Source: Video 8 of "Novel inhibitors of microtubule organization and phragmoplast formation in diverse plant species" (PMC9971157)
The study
The authors test small compounds on dividing plant cells, using Arabidopsis zygotes, tobacco BY-2 cells and the moss Physcomitrium patens. One compound is PP2, known in animals as a kinase inhibitor.

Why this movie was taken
To look at a class II Kinesin-12 protein in moss cells with and without PP2. It shows chloronema tip cells expressing Pp-Kinesin-12IIc fused to Citrine and tubulin (microtubules) fused to mCherry. The display is green and magenta; green is probably the kinesin and magenta the microtubules, but the caption does not say so. Moss was given 0.5% DMSO (control) or 10 µM PP2 for 30 min before spinning-disk confocal imaging. The treatment is printed at top right: the first frame is labelled DMSO and the last PP2, so the clips seem to play one after the other. Images are 30 s apart. The clock (min:s) counts from anaphase onset, negative before it, and probably restarts with the second clip. Scale bar 10 µm.

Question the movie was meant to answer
Where are the kinesin and the microtubules during cell division, and does PP2 make any difference compared with DMSO?

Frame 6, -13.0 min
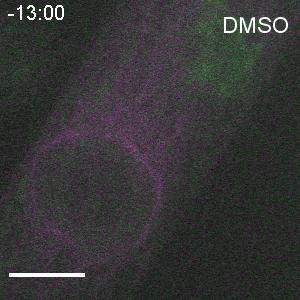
A moss chloronema tip cell, the stem-like cell at the end of a filament, is preparing to divide. Plant cells build an acentrosomal spindle and then, after anaphase, a phragmoplast: two facing microtubule arrays that guide vesicles to the midzone, where they fuse into a cell plate that grows outward to the side walls. Moss protonemal cells do this without the preprophase band that marks the division site in many land-plant tissues. In other work, class II Kinesin-12 motors gather where phragmoplast plus ends meet and help organise the midzone. The experiment asks whether PP2 alters that localisation or the microtubule arrays; this DMSO clip is the reference.

Thirteen minutes before anaphase, the cell is probably in prophase. Tubulin traces a ring, roughly 17 µm across, around a large region that excludes it, which fits microtubules gathering on an intact nuclear envelope. More tubulin signal lies in the cytoplasm along one side of the nucleus, and no spindle is visible. Kinesin-12IIc shows no clear enrichment on this ring or within the nucleus, as expected before its antiparallel midzone exists. The diffuse patch in its channel away from the nucleus may be chloroplast autofluorescence rather than motor.

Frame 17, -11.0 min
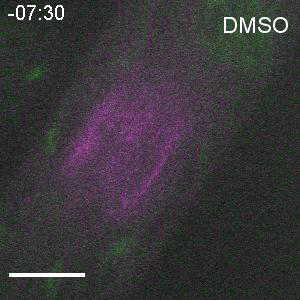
The cell has entered prometaphase: its nuclear envelope has probably broken down, and microtubules are building an acentrosomal spindle where the nucleus was. The perinuclear tubulin ring persists until about −11:00. By −10:30 it is fading on one side while tubulin stays concentrated over the opposite, tubulin-rich face, and by −9:30 tubulin pervades the formerly excluded region. Within another minute, bundles run along the filament's long axis, and by −7:30 they are brighter and enclose a broad spindle. Loss of the envelope barrier probably lets tubulin and assembly factors reach the chromosomes, where nucleation, bundling and motor sorting establish bipolarity. The poles still look broad and the chromosomes are unlabelled, so alignment cannot be judged.

The spindle lies several micrometres toward the tubulin-rich side of the former nucleus, perhaps moved by uneven microtubule forces, though drift may contribute.

Kinesin-12IIc shows no clear spindle enrichment; the small bodies in its channel outside the spindle are probably autofluorescent chloroplasts.

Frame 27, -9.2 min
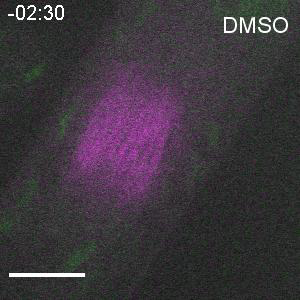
The cell has turned its sparse prometaphase array into a dense bipolar spindle and is probably now near metaphase. By −6:30, parallel bundles cross the interior that had held only diffuse tubulin between the two bright flanks. They multiply through about −5:00, and by −4:00 tubulin fills a compact barrel. After that the spindle changes little up to −2:30, so most of the assembly happens early in this interval. Microtubule-dependent nucleation, for example by augmin and γ-tubulin, probably supplies the added polymer, while kinetochores and crosslinking motors gather it into bundles. The later plateau fits a balance of growth and turnover while the last chromosomes attach, although the chromosomes are unlabelled. The poles stay broad, as expected without centrosomes.

Kinesin-12IIc still shows no distinct enrichment on the spindle or at its equator. Abundant spindle microtubules are therefore not enough to recruit it visibly in this control cell; any faint binding would be lost in the noise.

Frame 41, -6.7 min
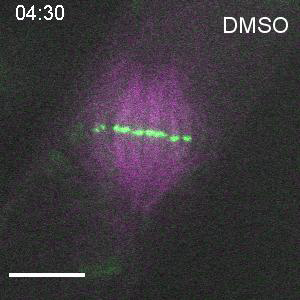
The cell has passed anaphase onset and turned its spindle into a phragmoplast, and Kinesin-12IIc goes from a faint signal along bundles to a sharp midzone row. The barrel changes little up to 0:00. By 1:00 tubulin is stronger in the two half-spindles than between them, and by 2:00 the array is longer (roughly 17 to 20 µm) and narrower, with distinct bundles spanning the middle, as expected when antiparallel interzonal microtubules remain between separating chromosomes (unlabelled here).

At about 2:00 Kinesin-12IIc rises faintly along the bundles in both halves, without an equatorial peak. Dots mark the midzone at 2:30, form a row by 3:00 and are bright, separate spots by 3:30, several on individual bundles. By 4:30 they are partly joined into short segments, and the row has widened from roughly 10 to 13 µm with the array. The motor probably binds along the interzonal bundles first, then walks to, or is captured at, plus ends in each antiparallel overlap, and neighbouring overlaps align into one plane. Recruitment only after anaphase suggests that it needs midzone organisation or a post-anaphase switch, perhaps falling CDK activity. Cell-plate vesicles are unlabelled, so fusion cannot be judged.

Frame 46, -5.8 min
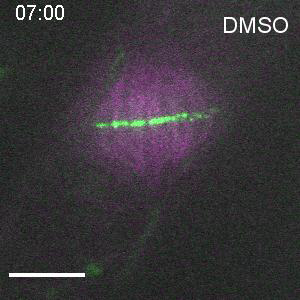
The control cell is consolidating its phragmoplast and starting to expand it toward the side walls. By 5:30–6:00 the Kinesin-12IIc spots merge into an almost continuous line, its brightest stretch growing from about 10 to 12 µm by 7:00. Dimmer, separate spots appear beyond both ends from 5:30, carrying motor across some 16–19 µm. Coalescence at the centre with new spots at the margins fits microtubule overlaps being added at the edge and aligned with the older ones, although flanking overlaps coming into focus could contribute.

Meanwhile the tubulin array shortens along its axis, from about 20 to 16 µm, and its pointed pole rounds off. The distal, minus-end parts of the microtubules are probably depolymerising or being drawn closer, while the plus-end zone that retains the motor persists.

The motor line and its array turn together by about 12°, so the midzone is probably mechanically coupled to its microtubules and not yet anchored at the walls. Drift could explain part of this.

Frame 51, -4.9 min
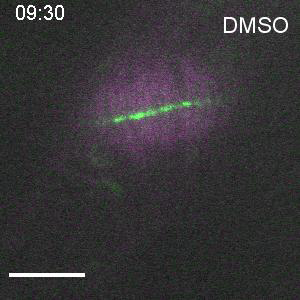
The control cell keeps its phragmoplast compact and flattens it into a disc, with Kinesin-12IIc still confined to the midzone. Between 7:00 and 9:00 the motor's small kinks straighten into one nearly straight line, as expected if neighbouring antiparallel overlaps are being pulled or crosslinked into a common plane. The line's faint ends stay about 20 µm apart, while the tubulin array broadens by only about 1 µm, so outward growth is now slow at most.

Tubulin bundles still meet the line from both sides, but the array shortens along its axis from about 16 to 14 µm, continuing the earlier trimming of distal, minus-end regions. Tubulin also dims by about a fifth over the interval, a steady decline that fits net loss of polymer, although bleaching could add to it. Tubulin has not cleared from the centre, so the array has probably not yet become the hollow ring that usually follows plate maturation there.

The midzone turns about 5° further, while the cell's side wall does not visibly turn, so the array is probably rotating within the cell and lying more obliquely across it. The motor dims a little at 9:30, which could be a small focus shift as well as loss of motor.

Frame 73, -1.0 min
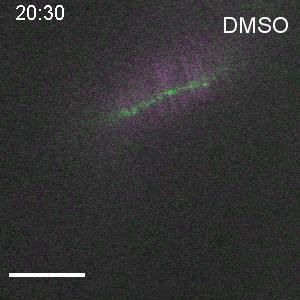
The control cell thins its phragmoplast into late cytokinesis, with Kinesin-12IIc still confined to the midzone after 20 min. The motor's faint ends remain about 20 µm apart and tubulin spans about 16 µm, so the disc has hardly widened since 9:30. Tubulin bundles still meet the line from both faces, but the array shortens along its axis from about 14 to 9 µm and dims. Turnover is therefore probably removing polymer faster than it is replaced, first from the distal, minus-end regions. Tubulin and motor both persist near the centre, so no clear hollow ring has formed in this plane.

From about 17:00 the motor line becomes more beaded and fades to roughly half its 14:00 brightness, mostly at its centre. Central overlaps may be disassembling over a maturing plate, but bleaching or focus could also contribute.

The midzone turns roughly another 10°, mostly before 17:00, then changes little. It now lies clearly oblique to the filament rather than straight across it. Its margins may by then be anchored at the cortex, but walls and plate membrane are unlabelled.

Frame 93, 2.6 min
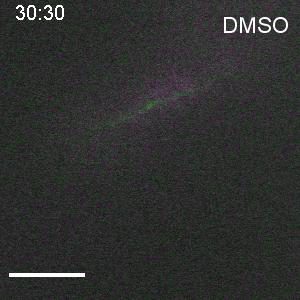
The control cell is probably finishing cytokinesis, dismantling its phragmoplast as the cell plate nears or reaches the side walls. Tubulin fades first: the bundles shorten and blur by 25:30, leaving by 30:30 only a faint, uneven patch, mainly on one face of the midzone. Kinesin-12IIc brightens into a more continuous line at 22:00–25:30 without lengthening. It then thins by 27:00, drops sharply by 29:00 and survives as a broken trace. Because it outlasts most visible tubulin, the motor probably stays on short, stable plus-end overlaps until they too disassemble. Gradual bleaching would not explain the brightening and steep loss, though focus could contribute.

The recovery is only partial, so a focus change probably accounts for some, but perhaps not all, of the dimming seen from 17:00.

The midzone now barely rotates, which supports, without proving, anchorage at the cortex. The last signals lie near the centre, so centre-to-edge clearing is still not seen; this plane may cut the disc off-centre.

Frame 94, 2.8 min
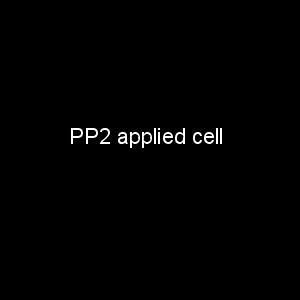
No cell is visible at this point: a title card ends the control sequence and introduces a different cell, treated with PP2. The disappearance of Kinesin-12IIc and tubulin here is therefore not phragmoplast disassembly. At 30:30, the control cell still held a broken motor trace and a little tubulin, so its final clearance was not recorded.

The control gives a timetable to test PP2 against. Kinesin-12IIc was not visibly enriched on the metaphase spindle, rose faintly along interzonal bundles at about 2:00, appeared as midzone dots at 2:30–3:00, merged into a nearly continuous line by about 6:00, and stayed there until most tubulin had gone at about 25:30–30:30.

In animals, PP2 inhibits Src-family tyrosine kinases, but plants lack clear Src counterparts, so its target here is uncertain. If it blocks binding to microtubules, the motor should stay in the cytoplasm; if it blocks concentration at the midzone, the motor may stay along the bundles; and if it acts on microtubules, the arrays themselves should change. With one cell per treatment, small timing differences could be ordinary variation.

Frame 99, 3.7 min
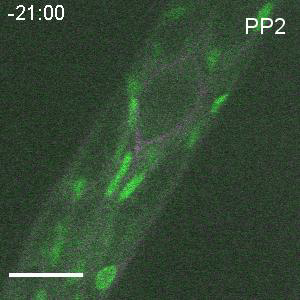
The PP2-treated cell has entered division, or is about to: 21 min before its anaphase, its nucleus still appears intact. Faint tubulin borders a tapered, tubulin-poor region roughly 7 by 13 µm, longest along the filament, which is probably the nucleus in late G2 or early prophase. Tubulin is strongest where two edges converge at one end of it, and a weak strand continues into the cytoplasm. Perinuclear microtubules gathered there may be holding or pulling on the nucleus and drawing out its outline. No spindle has formed.

Kinesin-12IIc shows no clear perinuclear enrichment, matching the control before its midzone existed. The bright rod- and lens-shaped bodies are probably autofluorescent chloroplasts seen edge-on and face-on, so they are not evidence that PP2 mislocalises the motor.

The earlier starting time does not itself show slower mitosis. A better test is the interval from envelope breakdown to anaphase, about 10–11 min in the control.

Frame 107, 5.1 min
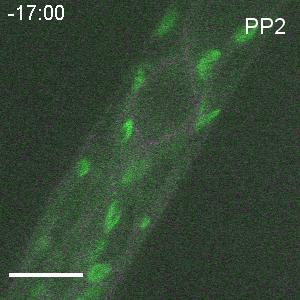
The PP2-treated cell is still before envelope breakdown at −17:00, while its perinuclear microtubules rearrange. Tubulin continues to border a tubulin-poor nucleus, and no bundles cross its interior. The bright tubulin focus at the nucleus's pointed end weakens by −20:00, but the end stays pointed, with tubulin along both converging edges, until about −18:30; by −17:30 it is blunter. Microtubules that were probably gathered there and pulling on the envelope may have released or spread around it, though a small focus shift could also hide the point. The nucleus itself barely travels.

Kinesin-12IIc remains without clear enrichment around or inside the nucleus. The elongated bodies beyond the pointed end separate, turn and change outline within a minute or two, as expected for chloroplasts moving in the cytoplasm and through the focal plane, so the cell is still actively transporting organelles under PP2.

The control broke down its envelope near −11:00, so an intact nucleus at −17:00 shows no PP2 effect yet.

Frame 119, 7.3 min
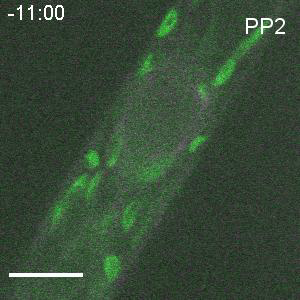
The PP2-treated cell has probably broken down its nuclear envelope between −12:00 and −11:00, entering prometaphase. Through −12:00, tubulin follows a thin rim around an interior that excludes it. By −11:00 the interior has filled with diffuse signal almost to the cytoplasmic level, and the rim survives mainly as patches along one flank. Soluble tubulin has probably entered as the barrier opened, while perinuclear microtubules are lost or reorganised into a spindle; no bundles cross the interior yet.

Before this, the nucleus has an angular corner at −16:00 and a rounder outline by −14:00. Its shape therefore fluctuates, and the earlier blunting need not mean a lasting release of pulling microtubules.

Diffuse signal in the Kinesin-12IIc channel also rises inside, perhaps unbound motor mixing in, but without discrete enrichment.

Breakdown about 11–12 min before anaphase, against 10–11 min in the control, gives no convincing sign that PP2 changes the timing of mitosis.

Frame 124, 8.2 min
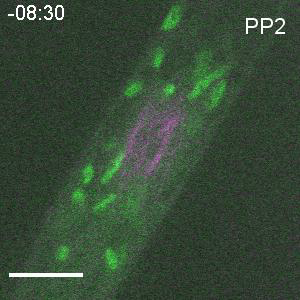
The PP2-treated cell is building its bipolar spindle, drawing tubulin from a loose perinuclear cage into two dense flanks along the filament axis. Between −10:30 and −9:00 the tubulin-bordered region narrows quickly, from roughly 8 to 4 µm. The flanks then mainly brighten, and by −8:30 fainter strands appear between them. The inward movement suggests that surviving perinuclear microtubules are gathered around the chromosomes, probably by crosslinking motors, while new nucleation adds polymer. I earlier allowed that they might be lost; reorganisation now looks likelier, though tubulin turnover cannot be seen here. One flank is brighter, and the poles remain broad.

The control formed axial bundles by about −8:30 and bright flanks by −7:30, so PP2 causes no obvious delay in this step. The narrower spindle may simply reflect a smaller starting nucleus.

Kinesin-12IIc shows no distinct enrichment on the new bundles, matching the control spindle. PP2's effect on its midzone recruitment remains untested until after anaphase.

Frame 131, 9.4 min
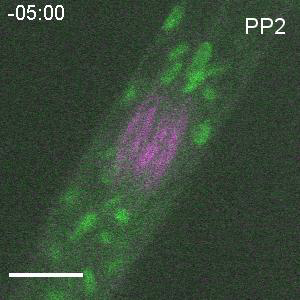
The PP2-treated cell is filling its two-sided prometaphase array with microtubule bundles, building a broader bipolar spindle. An interior bundle becomes distinct by −7:30. By −6:00, several near-parallel bundles cross the space between the flanks, and tubulin then concentrates in the central ones. The array widens from roughly 6 to 7 µm, mostly by −6:00, and brightens while its length hardly changes, so bundles are being added rather than merely gathered inward. Branching nucleation, for example by augmin and γ-tubulin, probably supplies polymer while kinetochores and crosslinkers bundle it. Darker gaps between bundles could hold chromosomes, but these are unlabelled.

The earlier inward narrowing was therefore a passing stage, not the spindle's final width. The control filled its interior between −6:30 and −5:00, so PP2 does not visibly block or delay this step.

Kinesin-12IIc still lacks distinct spindle or equatorial enrichment, as in the control. Chloroplasts keep moving in the surrounding cytoplasm but stay outside the spindle.

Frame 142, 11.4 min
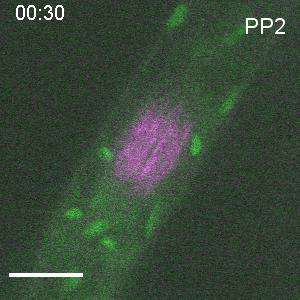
The PP2-treated cell has completed a dense bipolar spindle, held it through probable metaphase and, by the clock, just entered anaphase. From −4:00 to −2:00, near-parallel tubulin bundles, probably including kinetochore fibres, span most of the barrel. Its width stays near 8 µm and its length near 11 µm, while tubulin rises only slightly, so growth and turnover of microtubules are probably close to balance, as in the control's metaphase plateau.

From about −1:30 the bundles become less distinct, and by 0:30 tubulin fills the barrel more evenly, leaving only narrow dark gaps. Kinetochore fibres may be starting to shorten as interpolar microtubules fill in, but the chromosomes are unlabelled and a focus change could also blur the bundles. The spindle has not yet elongated or opened at its middle.

Kinesin-12IIc shows no equatorial enrichment. The control had none at 2:00 either, so this is not evidence that PP2 blocks recruitment; the informative window is about 2:00–4:30.

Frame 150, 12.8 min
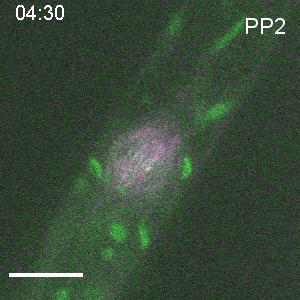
The PP2-treated cell elongates its spindle through anaphase, then reorganises it into a phragmoplast-like array over which Kinesin-12IIc accumulates but is not gathered into a line. By 2:00 the barrel has lengthened from about 12 to 16 µm and narrowed, as in the control, so PP2 does not visibly block spindle elongation.

Motor signal begins to rise on the array at about 1:30 and keeps rising to 4:30, while tubulin does not, so it reports new motor association. By 3:00–4:30 it follows the tubulin over the whole oval array, brightest on the central bundles and with a few small spots, but without the aligned midzone row that the control showed from 3:00. The control motor also lay faintly along its bundles at about 2:00, so the PP2 motor seems to reach this first stage and build up there. It can probably bind microtubules after anaphase but is not being concentrated at antiparallel plus-end overlaps; poor plus-end retention or disordered overlaps could explain this.

Tubulin dims by about a fifth to 3:00 and then holds steady, while the array shortens to about 10 µm and becomes rounder, with its bundles tilted off the filament axis. Tilt and focus could obscure a midzone, so later frames must separate delay from failure.

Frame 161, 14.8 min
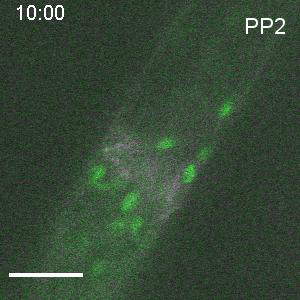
The PP2-treated cell keeps an array between its separated poles, but the microtubules spread sideways and thin out while Kinesin-12IIc stays distributed along them and forms no midzone line. From 5:00 to 10:00 the array shortens along the filament from about 10 to 6 µm and widens from about 8 to 14 µm, reaching both side walls. At 6:30–7:00 its bundles run roughly parallel to the filament axis, so the tilt at 4:30 was temporary. Tubulin falls gradually to about half. The motor peaks at about 5:00–6:00, then fades with the tubulin, still matching it bundle for bundle. By 10:00 tubulin is strongest in patches near opposite side walls, with a weaker centre.

Shortening and widening are what the control phragmoplast also did, so lateral expansion may be partly preserved. The control, however, had a nearly continuous motor line by 6:00, so midzone concentration now looks failed rather than delayed. Loosely crosslinked bundles could also simply splay apart. In Arabidopsis, midzone association of a related motor is lost without the overlap crosslinker MAP65-3 (PMC6747500), so missing or disordered overlaps could cause this pattern as well as a defect in the motor. Focus and bleaching may exaggerate the dimming. Chloroplasts move in around the weakened array, probably because it no longer excludes them.

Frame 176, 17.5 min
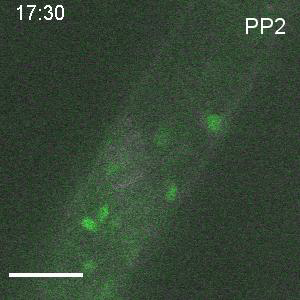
The PP2-treated cell is losing its remaining phragmoplast-like array instead of maturing it. At 10:30–11:30 the array still reaches both side walls, but its two tubulin patches fail unequally: by 12:30 one is barely visible, while the other keeps short bundles across about 5 µm beside the opposite wall. That remnant fades by 14:00 and is nearly gone by 15:00. Only diffuse tubulin and a faint streak, about 4 µm long, near the cell's middle are seen at 17:30. The streak could be a short bundle or perinuclear microtubules.

Having reached the walls, the array could have ended a hurried expansion, but its bundles are ragged and it lasts about half as long as the control's. Microtubule turnover probably outpaces nucleation and stabilisation; bleaching or focus may add to the fading, but uniform bleaching would not explain the unequal loss.

Kinesin-12IIc still forms no midzone line. It stays diffuse over the remnant bundles and fades with them. The control still had both motor line and array at 17:30, so cytokinesis has probably failed here. Cell-plate membrane and nuclei are unlabelled, so this cell cannot prove it; in another moss clip of the same study, a PP2-treated tip cell's array breaks up similarly and its two nuclei later come together, as expected without a dividing wall. Poor motor retention could cause or follow array collapse.

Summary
Moss tip cells divide with an acentrosomal spindle, then a phragmoplast whose facing microtubule arrays guide cell-plate assembly. In the DMSO cell, the nuclear envelope probably broke down around −11:00 to −10:00, and a dense barrel spindle formed by −4:00. After anaphase, Kinesin-12IIc rose faintly along interzonal bundles at about 2:00, became midzone dots at 2:30–3:00, probably at antiparallel plus-end overlaps, and merged into a nearly continuous line by 6:00. The line reached about 20 µm by then and hardly lengthened afterwards, while the array shortened along its axis and slowly faded. Tubulin had mostly gone by 30:30, leaving a broken motor trace.

The PP2 cell built a spindle on a similar schedule, with probable envelope breakdown near −11:00, and its spindle elongated by 2:00. From about 1:30 its motor accumulated along the whole array, following the tubulin, and never formed a midzone line. The array shortened and spread sideways to both walls by about 10:00 while losing half its tubulin, left unequal patches and was nearly gone by 15:00, so cytokinesis probably failed.

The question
In the control, Kinesin-12IIc shows no clear enrichment on the metaphase spindle and marks the phragmoplast midzone from 2:30–3:00, with tubulin bundles meeting it from both faces (clear at 7:00). With PP2, spindle assembly looks largely normal (−5:00), but after anaphase the motor stays spread along the microtubules (4:00–10:00) instead of concentrating. Its phragmoplast-like array then disperses, leaving diffuse tubulin and a faint streak at 17:30. The visible difference is clear, and a line like the control's would not be hidden by the display, but the answer is partial: there is one cell per treatment in a single plane. In other clips of the study, a PP2-treated moss tip cell ends with its two nuclei coming together, and PP2-treated tobacco cells show no clear midzone line of a related Kinesin-12 and lose their phragmoplast early, so the failure is probably not peculiar to this cell. The movie cannot show whether motor mislocalisation causes array collapse or follows it, nor what PP2 targets.

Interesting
1. Under PP2, the motor appears along microtubules about when the control motor does, and then mirrors the tubulin. The control motor also lies along bundles briefly, at about 2:00, before concentrating. PP2 may therefore block the step from microtubule binding to midzone retention. Moderate confidence. In Arabidopsis, a related motor needs the crosslinker MAP65-3 for that retention (PMC6747500), so imaging MAP65 and the plus-end marker EB1, and single motors, with and without PP2 would separate a motor defect from missing overlaps.

2. The PP2 array shortens and widens to both walls without a motor-lined midzone, then breaks into unequal patches. Lateral expansion may not need the midzone line, or loosely crosslinked bundles may simply splay apart. Low to moderate confidence, because this is one plane. Z-stacks, MAP65 imaging and tubulin photobleaching could test it. A class II Kinesin-12 mutant would show whether motor loss alone is enough, and a membrane dye whether any plate forms.

3. The control midzone rotates by roughly 30° between 4:00 and 17:00 and becomes more oblique to the filament, then almost stops, while early on the side wall does not visibly turn. It may be steered until its edge reaches the cortex. Low to moderate confidence, since focus and drift may contribute. Wall and membrane labels, many cells, and actin disruption or laser cutting at the phragmoplast edge would test steering and anchorage.

